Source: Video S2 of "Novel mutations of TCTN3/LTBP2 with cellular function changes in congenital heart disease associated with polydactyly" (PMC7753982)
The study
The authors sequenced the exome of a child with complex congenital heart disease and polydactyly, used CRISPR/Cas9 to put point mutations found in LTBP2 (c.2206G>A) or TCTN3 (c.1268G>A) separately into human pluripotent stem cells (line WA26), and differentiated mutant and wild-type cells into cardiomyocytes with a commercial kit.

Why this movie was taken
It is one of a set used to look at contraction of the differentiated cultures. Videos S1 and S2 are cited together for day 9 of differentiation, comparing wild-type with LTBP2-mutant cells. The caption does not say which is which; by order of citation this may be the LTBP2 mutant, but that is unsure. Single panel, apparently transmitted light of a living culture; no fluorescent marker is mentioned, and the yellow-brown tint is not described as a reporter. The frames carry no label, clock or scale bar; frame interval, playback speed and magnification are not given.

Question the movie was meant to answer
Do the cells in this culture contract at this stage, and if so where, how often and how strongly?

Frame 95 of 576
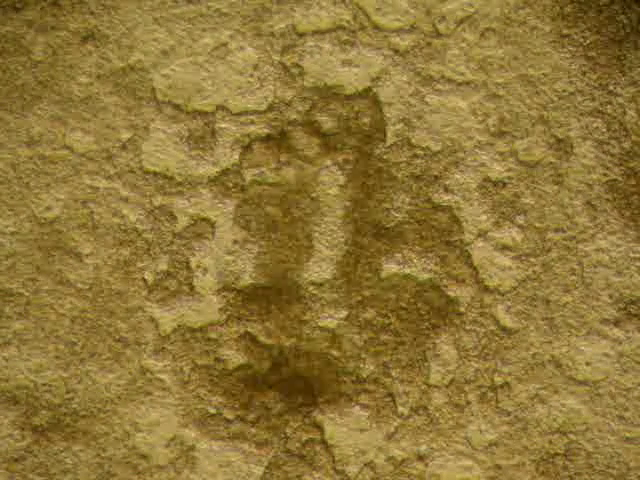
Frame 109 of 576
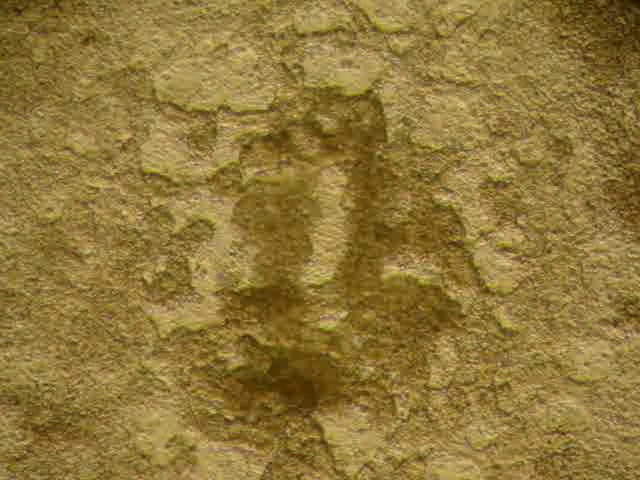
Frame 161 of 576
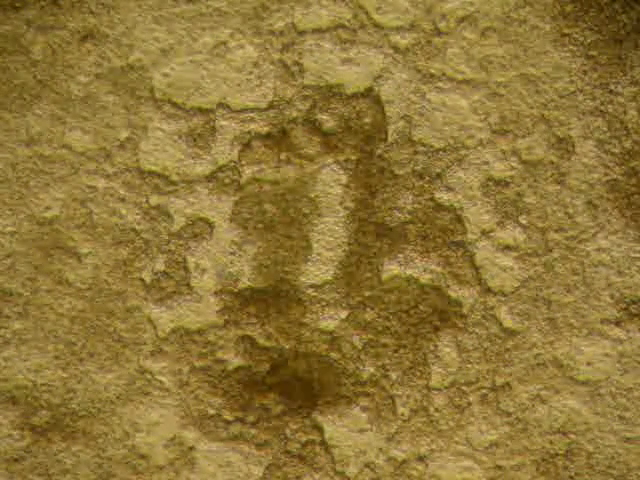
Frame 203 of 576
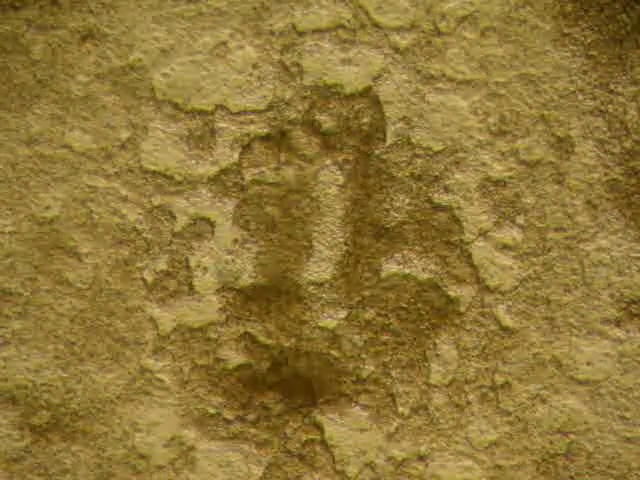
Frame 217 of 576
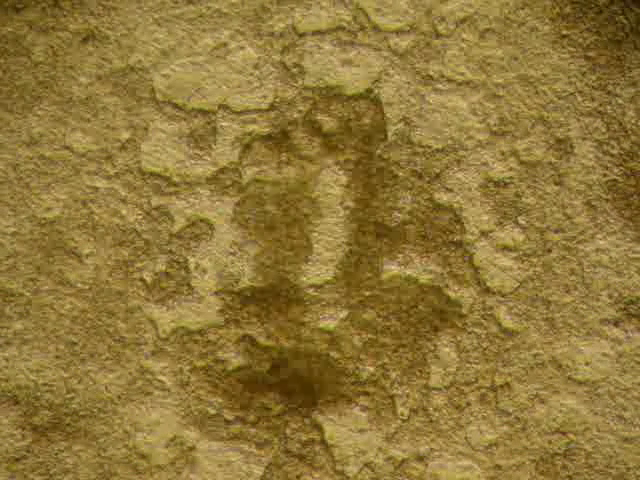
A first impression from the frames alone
The leading site of the beat switches between two places while the beat interval hardly changes. Seen: movement starts beneath the dark mass near frames 76 and 184, at the right-hand far border near 294, at both almost together near 401, at the right border for the extra beat, and beneath the mass again near 565. The first four starts are still about 108 frames apart. Known: coupled cardiomyocytes are usually captured by the fastest pacemaker group. Inference: two groups with almost equal rates are weakly coupled and drift in phase, so the lead changes without a change in rate. One unseen source feeding the view by two routes would also explain it, as movement reaches the upper and lower edges of the view.

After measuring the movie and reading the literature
Two spots take turns starting the beat
In one dish of beating human heart cells, each beat starts at one of two separate spots or at both at once, and the spot that starts it can change from one beat to the next while the first four beats stay almost evenly spaced.

Heart muscle cells in a dish beat on their own. Usually one small group fires first and a wave spreads from it. The first reader saw the starting place change while the rhythm hardly did. The pixels bear this out; the cause is untested, since no voltage or calcium was recorded.

The file repeats frames and drifts in focus, especially before frame 290. After removing drift I mapped local shortening, which marks cells contracting rather than being pulled. Of six starts, three lead from the bottom edge beneath the dark mass (74, 184, 565), two from the right border (292 and an extra beat near 421-424), and one from both at once (400). The first four are 110, 108 and 108 frames apart.

Are these two pacemakers? If the right-hand wave had triggered the bottom tissue, that tissue should contract later than its neighbour on the right, and from right to left. In the extra beat it does: right, middle, then bottom at 436, with reversed spread. In beats 3 and 4 it does not: it starts no later than the tissue to its right and spreads left to right, as when it leads. So in two of three such beats the bottom did not follow the visible wave. In beats 1 and 2 the right site follows the bottom by 11-12 frames, like a captured follower. I infer two weakly coupled sites whose timing jitters. A smooth phase drift at constant rate does not fit: the right site waited 111 frames, then 96.

Some results go against me. The tissue between the sites is stretched rather than quiet, so its silence proves nothing. The bottom site touches the frame edge, so a wave could enter from below. The first-start intervals are more even than a toy model of two jittering sites usually gives (3-13 % of runs). A hidden source with two exits of changing delay therefore remains possible.

No switch was seen in the other movies: S4 starts at one place in five of five beats, S1 is too coarse to be firm, and S3 moves too much.

The paper uses these movies for beat rate; its text and Figures 3-5 do not address where beats start. The behaviour is known: stem cell-derived sheets show 'pacemaker translocations', including a one-beat stage with both corners leading, and rodent cultures switch often, with the same proposed mechanism. This is a clear label-free example of a known thing. Its practical lesson is that a rate count misses changes of leading site and extra beats.

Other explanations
1. One off-view source feeding the view by two routes of varying delay: about 24 %. For: intervals 110, 108, 108 whichever site leads (toy model of two jittering foci gives that evenness in 3-13 % of runs with a switch; parameters chosen by me); bottom site at the frame edge. Against: the right site starts as a small spot inside the view with no earlier shortening in the strip to its right; the lag shifts by 21 frames, so fixed delays fail; no beat near 508, so the source must have been reset or blocked by the extra beat.
2. Re-entry as cause of the lead switch: about 5 %. Possible for the extra beat only, 21-24 frames after the right site fired in beat 4; beats 1-4 each follow some 60-70 still frames. Not settled by motion data.
3. One focus, the second being passive pulling: about 2 %. Against: local shortening starts separately at both sites. Pulling does distort the tissue between.
4. Drift, focus change or repeated frames: about 1 %. Real in the file, but onsets are local, repeated, and present at 400 and 565 when drift is near nil.

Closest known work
Nearest: PMC8920264 (opened), 'pacemaker translocations' in 2D stem cell-derived cardiomyocyte monolayers on electrode arrays. The region moved at least twice in 21 of 30 recordings; the legend and text of its Fig 3 describe the lead going from one corner, to both corners for one beat, to the opposite corner. Same pattern, recorded electrically. Left as new here: only a label-free mechanical example in another culture, with an extra beat after the shared beat.
PMC9541716 (opened): rodent ventricular cultures; site of origin switches abruptly; proposes that the leading region slows through intrinsic variability and another takes over. Same mechanism, other species.
PMC5339708 (opened): human embryonic stem cell cardiomyocytes; origin stable over 20 minutes, changing over days, and may lie outside the array. Differs in time scale; supports the off-view caution.
PMC9135279 and PMC7770336: openings only (software for such instability; leading-site shifts in whole hearts).

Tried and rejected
Whole-frame change and brightness: dominated by focus drift. 32 px displacement: shows the switch but mixes in passive pulling. Silence of the gap tile as proof of independence: I first relied on it, then dropped it, as the tile is stretched and also fails in the captured beat. Pinpointing the extra beat's origin: not possible. Onset in S1: too coarse. S3: global movement. Toy model: too few beats to decide. Search for LTBP2 and beat origin: only the source paper concerned the gene.

